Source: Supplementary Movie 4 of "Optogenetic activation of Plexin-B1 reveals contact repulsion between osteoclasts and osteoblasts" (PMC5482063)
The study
The authors culture mouse bone-forming cells (osteoblasts) next to bone-resorbing cells (osteoclasts) or their precursors, film them as they migrate and meet, and test how contact affects migration and what signalling is involved.

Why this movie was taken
It is a comparison for the osteoclast co-cultures. MC3T3-E1 cells, a mouse osteoblast-like line, are filmed with primary mouse bone marrow macrophages (BMMs), the precursors that become osteoclasts when treated with RANKL. In this assay the two cell types are seeded in adjacent chambers of a culture insert, which is then lifted so that cells can migrate across the gap. Imaging is phase contrast with a 10x objective, in one panel; there is no fluorescent marker. No label in the frames says which cell is which type. The printed clock, apparently hours:minutes:seconds, runs from 00:00:00 to 03:20:00, about 5 min per frame over 41 frames. A white scale bar is shown; its length is not stated for this movie.

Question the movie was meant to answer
What do the protrusions and the direction of migration of MC3T3-E1 cells do, if anything, when the cells touch macrophages?

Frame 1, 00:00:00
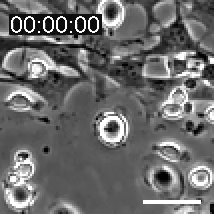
Two cell lineages that work together in bone face each other here across the gap left by the culture insert. MC3T3-E1 osteoblast-like cells crawl by pushing out thin, actin-driven lamellipodia, gripping the substrate through integrin adhesions and pulling the cell body forward. In many cell types, touching a neighbour makes the protrusion collapse and the cell repolarise away, which is contact inhibition of locomotion; it can also occur between unlike cells (PMC4761371). The movie tests whether macrophages, which lack the full osteoclast programme until RANKL induces it, provoke such a response.

Nothing is labelled, so I assign identities by form. The crowded, flattened and elongated cells with dark, granular cytoplasm are probably the osteoblasts, packed into a sheet with a scalloped front. Their thin lamellae are probably the darker, faintly granular borders of that front; the smooth, even areas between them match the open gap and are probably bays and holes of bare substrate. The small, compact, phase-bright cells scattered singly or in clusters ahead of them are probably BMMs, although some of the round ones could be loosely attached or dying cells.

One rounded, probable macrophage lies just outside two of these bays, and another small cluster borders the front, so contact is imminent or just beginning. A single frame cannot show whether any protrusion is advancing or retracting.

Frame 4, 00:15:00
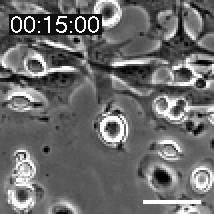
The probable macrophages are probing their surroundings while their bodies barely move, so these are living, attached cells. The one ahead of the front pushes out a small process toward the open gap by 5 minutes. By 15 minutes this process has shrunk, and new short projections face the osteoblasts. A larger neighbour shifts its thin skirt from one side of its body to the other, probably through rapid actin turnover without stable polarity. In the cluster beside the front, two cells roll from stacked to side by side.

Osteoblast margins narrow the bays around the central macrophage and an enclosed hole near the cluster, as expected of spreading lamellae. Deeper in the sheet, another hole widens as a thin bridge withdraws. Protrusion and retraction thus coexist, including away from macrophages, and no collapse at the front is yet attributable to contact.

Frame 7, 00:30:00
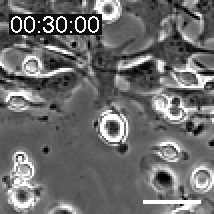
The osteoblast beside the macrophage cluster is spreading forward and repolarising within the sheet. Its dark, granular body broadens from a narrow wedge and fills most of the hole separating it from a bright, compact neighbour, probably a macrophage. Its opposite side narrows to a thin strand and leaves a new bay of bare substrate. Protrusion at one side and withdrawal at the other fit actin-driven advance with myosin-driven rear retraction. The compact neighbour becomes more spindle-shaped as the gap narrows, but whether the two touch is unresolved.

At the front, osteoblast lamella encroaches on the bay between the central probable macrophage and the cluster and now reaches close to the macrophage's sheet-facing margin, without visible collapse. The bay on its other flank hardly changes. That macrophage stays put. Its projections toward the osteoblasts come and go, and the one facing the gap shrinks and regrows within minutes, so its protrusions still lack stable polarity. So far, proximity has not stopped osteoblast spreading, though this is too early to exclude a contact response.

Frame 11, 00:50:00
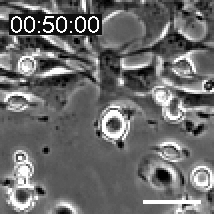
The osteoblasts keep reshaping around the macrophages without recoiling from them. The granular osteoblast beside the cluster draws its rear margin forward, so the bay behind it widens steadily, while the small bay on its side away from the cluster shrinks to a bright speck. Its body also darkens and compacts, suggesting actomyosin contraction and thickening, and the hole near its compact neighbour persists as a narrow slit.

That spindle-shaped neighbour, probably a macrophage, loses its long tail and rounds within 5 minutes, but seems to keep a short process against the sheet. The upper cell of the cluster shifts into apparent contact with the osteoblast's front margin. A slit opens nearby at 45 minutes but has mostly closed by 50, so it is not a lasting retraction.

At the front, osteoblast lamella still borders the central macrophage, which edges slightly toward it and sends short projections its way. Overlap could hide true membrane contact, but close apposition has produced no clear lamellar collapse.

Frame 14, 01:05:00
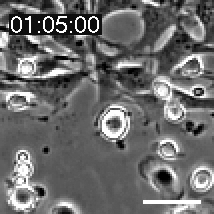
The osteoblasts keep rearranging their lamellae while macrophages work along and into the sheet, with no visible recoil. The upper cluster cell, probably a macrophage, shifts deeper along the osteoblast's margin, and its partner stays close behind and becomes rounder. The granular osteoblast beside them holds its place, and the bay on its far side narrows to a slit by 60 minutes, so local spreading continues despite apparent contact.

Elsewhere in the sheet, a small bay opens under the large round hole and the diagonal slit widens. Such retractions occur away from the cluster and probably reflect ordinary traction between neighbouring osteoblasts. The compact neighbour, probably a macrophage, edges into the bay on its far side, becomes triangular and draws out a tail behind it, suggesting brief polarised crawling.

The central macrophage barely moves as most of its projections shorten. Osteoblast lamella still curves around its upper side without collapse, though membrane contact remains unproven.

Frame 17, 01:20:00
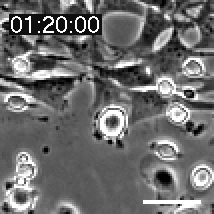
An osteoblast lamella now occupies the space between the central macrophage and the cluster. Its margin sharpens by 10 minutes into an arc linking the central macrophage's flank to the lower cluster cell, and the cytoplasm behind it becomes darker and more granular. The osteoblast is probably thickening this lamella as cytoplasm moves in, although the smooth, slightly concave edge could also reflect tension between anchored points. It does not collapse where it borders either macrophage.

The two cluster cells, probably both macrophages, part: the lower one slips toward the gap while the upper stays wedged at the sheet. Beside the upper cell, a slit between osteoblast margins lengthens. This could be a small local retraction, but similar bays open and close away from macrophages, and the one under the large round hole has nearly refilled.

The compact neighbour withdraws its tail and rounds up, ending its brief polarisation. The central macrophage's short projections now lie mainly on its gap side, yet its body hardly moves, so it shows no clear escape response.

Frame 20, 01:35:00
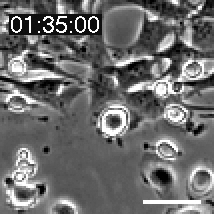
Osteoblasts around the wedged upper macrophage now pull apart from one another on several sides, the closest thing yet to a local contact response. The slit leading to that cell widens into a wedge before shortening, the speck-like gap beside the granular osteoblast reopens by 30 minutes past the hour and becomes a two-lobed hole, and a bay spreads on the macrophage's other side as a thick osteoblast process thins into strands. Myosin-driven tension between neighbouring osteoblasts could explain this, and a bay also opens between elongated cells farther along the sheet, so contact is not clearly the cause.

Spreading continues meanwhile. An osteoblast fills most of the rear bay, and lamella narrows the one above the central macrophage. The margin between that macrophage and the lower cluster cell becomes more concave but still spans them, without full collapse.

The central macrophage loses some gap-side projections yet hardly moves, while another probable macrophage in the gap broadens and flattens, consistent with adhesion and spreading.

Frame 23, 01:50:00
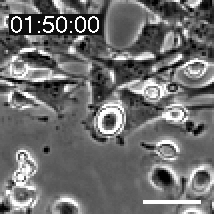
The osteoblast between the central macrophage and the lower cluster cell resumes its advance. Its concave margin fills out by 1 h 40 min and now runs nearly straight from the macrophage's gap-side flank to the cluster cell, as expected if actin-driven spreading overcomes edge tension. Apposition to both probable macrophages has not stopped it. On the central macrophage's other flank, the open bay also shrinks as osteoblast margins move in.

The possible local contact response I raised last time now looks weaker. The two-lobed hole near the upper macrophage merges, then osteoblast margins squeeze it into a slit. That macrophage slides along the cleft toward the central one and looks flatter by 1 h 50 min. The cleft opens toward the central macrophage, and another bay enlarges around the compact neighbour, so osteoblasts still separate locally, probably under mutual tension.

The central macrophage shifts slightly toward the sheet and regrows gap-side projections, which does not suggest repulsion. In the gap, the macrophage that flattened stays broad, so its adhesion and spreading persist, while a larger neighbour loses its thin skirt.

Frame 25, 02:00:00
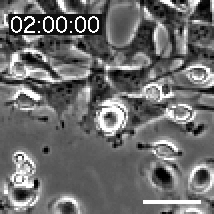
The osteoblasts close the cleft in front of the wedged upper macrophage. Their margins squeeze its broad mouth into a thin line by 2 hours, while the macrophage stays put. The bay around the compact neighbour also narrows, so the openings I considered as possible contact responses are again transient. Actin-driven spreading probably refills them whenever tension between osteoblasts eases.

Deeper in the sheet, away from the cluster, osteoblasts part instead: one slit widens into an oval, another opens beside it, and a rounded bay forms under the large hole. This supports mutual traction over contact as the cause of such gaps.

On the central macrophage's other flank, granular osteoblast lamella narrows the bay further and its faint edge creeps gapward. The margin toward the lower cluster cell holds without clear advance or collapse. The central macrophage loses some projections, then extends a tuft toward the gap, yet its body barely moves. Nearby, a probable macrophage in the gap regains a short process opposite its long one. It has alternated between one and two processes before, so it still shows no settled direction.

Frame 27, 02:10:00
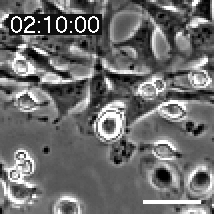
The central macrophage probably now polarises toward the gap, its clearest directional move so far. Its small gap-side tufts merge by 2 h 10 min into one broad, dark, granular lamella close to the bipolar macrophage's process. In the same 5 minutes its body shifts a little the same way, by about a tenth of its diameter, and elongates, leaving a bright, tapered end facing the osteoblasts. This fits stabilised actin-driven protrusion with rear contraction, although which came first is not resolved. Contact with osteoblasts could have triggered it, but so could spontaneous polarisation of a macrophage that has been probing for two hours.

The osteoblast margin toward the lower cluster cell draws back slightly and that cell shifts toward the sheet with it, suggesting tension across an attachment, but the lamella does not collapse. On the central macrophage's other flank, lamella narrows the bay, while the granular osteoblast beyond it retracts its far side. The cleft ahead of the upper cluster cell has closed, and that cell rounds up in place. Osteoblasts thus still show no uniform recoil from macrophages.

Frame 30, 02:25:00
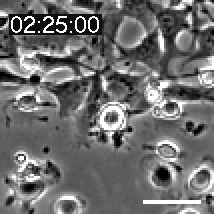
The central macrophage's polarisation toward the gap proves transient. Its broad gap-side lamella persists at 2 h 15 min, narrows to a point by 2 h 20 min, then breaks up into several short projections as the body rounds and shifts back toward the osteoblasts. Weak adhesion or loss of front-rear polarity could explain this.

Osteoblast lamella keeps advancing beside this macrophage. The bay on its flank narrows, and a faint margin now seems to reach past the body toward the gap, perhaps passing beneath it. Deeper in the sheet, the oval slit closes to a line and the large hole shrinks, fitting renewed spreading. The upper cluster cell compacts and rejoins its partner.

Farther out in the gap, a spreading macrophage sends a curved ruffle around a group of round cells, which then lose their distinct outlines. It may be engulfing dying cells, but simple overlap is equally possible.

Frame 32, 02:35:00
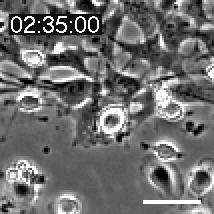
An osteoblast now probably advances beneath or around the central macrophage instead of stopping at it. The faint margin I noted before becomes a dark, granular lamella on the macrophage's flank, and by 2 h 35 min its edge runs continuously past the gap side of the body. Actin-driven spreading onto open substrate would explain this, and it is the clearest sign yet against collapse on contact, although a broad macrophage skirt could look similar. The macrophage stays almost in place, rounded, with few projections left.

On its other flank, the margin toward the lower cluster cell also creeps gapward. Behind that margin, a small hole opens between osteoblasts, while deeper in the sheet the large hole becomes smaller and triangular and another acquires a thin crossing strand. Such mixed remodelling still favours mutual traction.

The bipolar gap macrophage becomes a sharper spindle and the one beside it a teardrop, without clear travel. In the suspected engulfment, the ruffle withdraws and some round outlines reappear, so uptake, if it is under way, is not complete.

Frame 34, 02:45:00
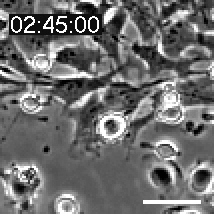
The osteoblast lamella between the central macrophage and the lower cluster cell now thins from within, the clearest local withdrawal beside a macrophage so far. The small hole behind its margin lengthens by 2 h 40 min into an oblique bay. By 2 h 45 min only a narrow, dark strap spans to the cluster, with a more concave gap-side edge. Actomyosin tension between anchored points probably pulls it taut. Contact could contribute, but osteoblasts deeper in the sheet also part around a darkening, compacting cell, while the triangular hole narrows to a sliver.

On the macrophage's other flank, lamella still gains ground. Its continuous edge breaks into several fine points, but these reach farther into the gap than the edge did at 2 h 35 min. Uneven protrusion could produce this shape. The macrophage shifts gapward too, perhaps carried by the spreading lamella, without projections of its own to lead it.

Farther out, the round cells beside the spreading macrophage lose their last distinct outlines by 2 h 45 min and become one compact, granular mass against its body. This makes uptake of dying cells more plausible, though lysis or overlap could look the same.

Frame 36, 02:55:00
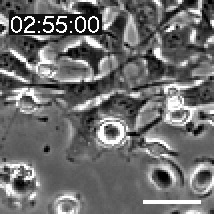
The osteoblast strap spanning from the central macrophage's flank to the cluster is thinning to a cord. The bay behind it widens, and by 2 h 55 min only a dark, kinked strand remains, one short arm meeting the macrophage's flank and a longer one running obliquely to the cluster. It is probably a tensed retraction fibre or a thin actomyosin-rich process. The lower cluster cell shifts outward as the strap narrows, so separating anchors may be stretching it. This is real local withdrawal beside macrophages, but osteoblasts deeper in the sheet do the same: one darkens into a star shape as the bay beside it enlarges and rounds.

On the central macrophage's gap side, the fine points of the osteoblast lamella are joined again by thin, scalloped lamella that reaches slightly farther forward, so the earlier breakup was not a collapse. That macrophage drifts gapward with it but stays round; since 2 h 25 min it has moved about half its diameter, its longest directed shift so far. The bipolar gap macrophage flattens and shifts toward the osteoblasts, its leading process now apparently meeting the lamella. It approaches rather than avoids them, though the osteoblast's response to this new contact cannot yet be judged.

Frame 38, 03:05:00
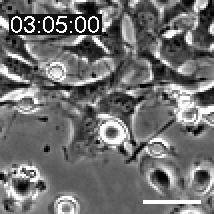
The osteoblast strand between the central macrophage's flank and the cluster now behaves like a cord under tension. By 3 h its kink has gone and it runs straight, passing the macrophage's gap side to a forward anchor at the lamella's edge. The cluster shifts farther away, the cord lengthens, and the bay behind rounds out as granular cytoplasm withdraws. Actomyosin contraction combined with stretching could explain this; a specific response to macrophage contact cannot be excluded.

Osteoblast lamella persists around the central macrophage's other side, darker and more granular, with an uneven edge and no general recoil. Deeper in the sheet, the star-shaped osteoblast withdraws its lower arm, leaving thin lines, probably retraction fibres, as two bays merge. A small round cell of uncertain type moves into this space, but the retraction lies away from the front cluster.

The bipolar gap macrophage retracts its processes and rounds up almost in place, so the approach I described was brief.

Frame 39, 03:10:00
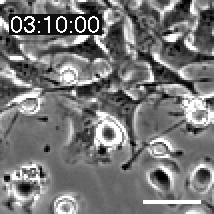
The granular osteoblast beside the cluster finishes a taper that has been building for some minutes, going from a curved band to a diagonal spindle. Bare substrate opens on its far side, and the osteoblast cytoplasm that bordered the cluster's outer flank is largely gone from that space within 5 minutes. The spindle's tip still points at the upper cluster cell, probably a macrophage, and seems to reach it. This fits actomyosin contraction around a retained adhesion better than a clean turn away, although a contact-triggered contraction remains possible.

The cluster makes its fastest shift so far along the front, and short, dark lines point back from it toward the new bay, probably retraction fibres. The cord lengthens again, thinning toward the cluster while its forward end thickens into a knob. Its cytoplasm is probably draining toward that anchor as the rest is stretched.

Around the central macrophage, osteoblast lamella keeps its forward reach but looks paler and thinner, without clear collapse. That macrophage grows a short, dark gap-side projection, and the formerly bipolar one puts out a new process away from the cord; neither travels far. Deeper in the sheet, the small round cell moves faster through its bay while the star-shaped osteoblast narrows, so contraction is again not limited to macrophage neighbours.

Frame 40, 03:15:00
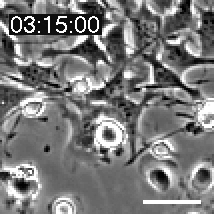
The small round cell of uncertain type is crossing the osteoblast sheet obliquely, partly along the front and partly toward the gap. Within 5 minutes it moves about a quarter of the scale bar, from the merged bay to the thin osteoblast bridge along the bay's gapward margin. It now lies against or over that bridge, hiding whether the strand has parted, with a dark process on one flank. Such directed travel makes a motile macrophage more likely than a dying cell. The granular osteoblast behind it becomes denser and shifts the same way as a bay widens at its rear, probably through contraction.

At the front, the cluster moves farther from the osteoblasts and begins to leave the field. The cord now runs to a patch of dark granules beside the cluster, so whether it still attaches to a macrophage is unclear. Its forward knob shrinks to a taper and draws back slightly, so that anchor may be weakening under tension. Osteoblast lamella beside the central macrophage loses granular cytoplasm and thins, although its faint outer margin remains. This is local withdrawal, without a clear turn away. The macrophage adds short gap-side projections but stays in place.

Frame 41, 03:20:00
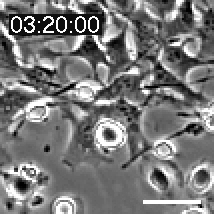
The small round cell, probably a motile macrophage, leaves the bay and squeezes toward the gap, while osteoblasts behind it re-form the boundary of a smooth, round bay. It now lies on the bay's gapward side, beside a straight, dark strand that could be its own process or a tensed osteoblast bridge. Osteoblasts thus seem to deform around a passing cell and reseal.

The cord's forward tip reaches slightly farther into the gap again, so its forward anchor has not failed. Its other end thickens where it meets the dark granules, while the cluster has almost left the field. The strand joining the cord's tip to the lamella beside the central macrophage has faded, suggesting local retraction. The macrophage loses most gap-side projections but stays put, and the lamella's faint outer margin persists.

Across the movie, then, osteoblasts beside macrophages both spread and withdraw without consistent collapse or turning away. The lamella beside the central macrophage has gained about one scale-bar length since about 1 h 25 min. Similar retractions deeper in the sheet favour ordinary traction, but unlabelled cells and uncertain membrane contact cannot exclude a weak response.

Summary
MC3T3-E1 osteoblast-like cells probably move here by balancing actin-driven spreading against actomyosin tension between anchored neighbours, while most probable macrophages (BMMs) probe with little net travel. At 0 h the osteoblast sheet, scalloped by bare bays, ends behind a compact central cell, probably a macrophage, and borders a small macrophage cluster. By 1 h 05 min, lamella curves around the central cell and the upper cluster cell seems wedged against the sheet. Bays open, close and move throughout, including far from the front. From about 1 h 25 min, lamella on the central cell's flank advances into the gap, and from about 2 h 35 min it probably extends around or beneath that cell, gaining about one scale-bar length by the end. At about 2 h 10 min the central cell shows a broad granular protrusion toward the gap, lost by 2 h 25 min; from then to 2 h 55 min it drifts gapward by about half its diameter as the lamella advances. From 2 h 40 min, the osteoblast margin linking it to the cluster thins into a cord, which lengthens until about 3 h 10 min as a bay opens behind and the cluster moves off along the front. From about 2 h 40 min, fastest after 3 h, a small round cell travels obliquely through the sheet and nears the gap by 3 h 20 min.

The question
Partly answered. Osteoblast protrusions show no consistent collapse or turning away beside macrophages. Lamella borders the central macrophage at 1 h 05 min, lies around its gap side at 2 h 55 min and still flanks it at 3 h 20 min, having gained ground overall. Against this, the neighbouring margin withdraws into a cord between 2 h 40 min and 3 h 20 min, and the granular osteoblast beside the cluster tapers to a spindle by 3 h 10 min. Similar retractions deeper in the sheet favour ordinary traction. Identities are inferred, true membrane contact is unresolved and few encounters are seen, so a weak or occasional response remains possible. The osteoclast comparison is not in this movie. In the companion Supplementary Movie 3, an osteoblast close to a giant, ruffled cell, probably an osteoclast, gives up its broad shape between about 2 h and 2 h 35 min and becomes a spindle directed sideways; that is one encounter only.

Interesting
First, the osteoblast margin becomes a cord, kinked at 2 h 55 min and then straight and longer. It could be a tensed retraction fibre or cell process, perhaps attached to macrophages, although by 3 h 15 min it runs to dark granules beside the departing cluster. I am confident of its formation but not of its attachments. Laser cutting with labelled myosin and membranes would test tension and anchorage.

Second, a small round cell, present in the sheet from the start, travels about one scale-bar length between about 2 h 40 min and 3 h 20 min, and osteoblast margins re-form behind it. It may be a macrophage exploiting gaps between osteoblasts; its displacement is clear, its identity and route are not. Lineage labels and confocal time-lapse would show whether it passes over, under or between cells.

Third, the central cell's clearest shift is not led by its own protrusion: its broad lamella fails, and only afterwards does it drift gapward, in step with the lamella beside it. It may be carried on the spreading osteoblast, but it might be crawling weakly or be a rounded osteoblast. My confidence in the drift is good, in its cause low. A macrophage label and adhesion imaging would separate these possibilities.

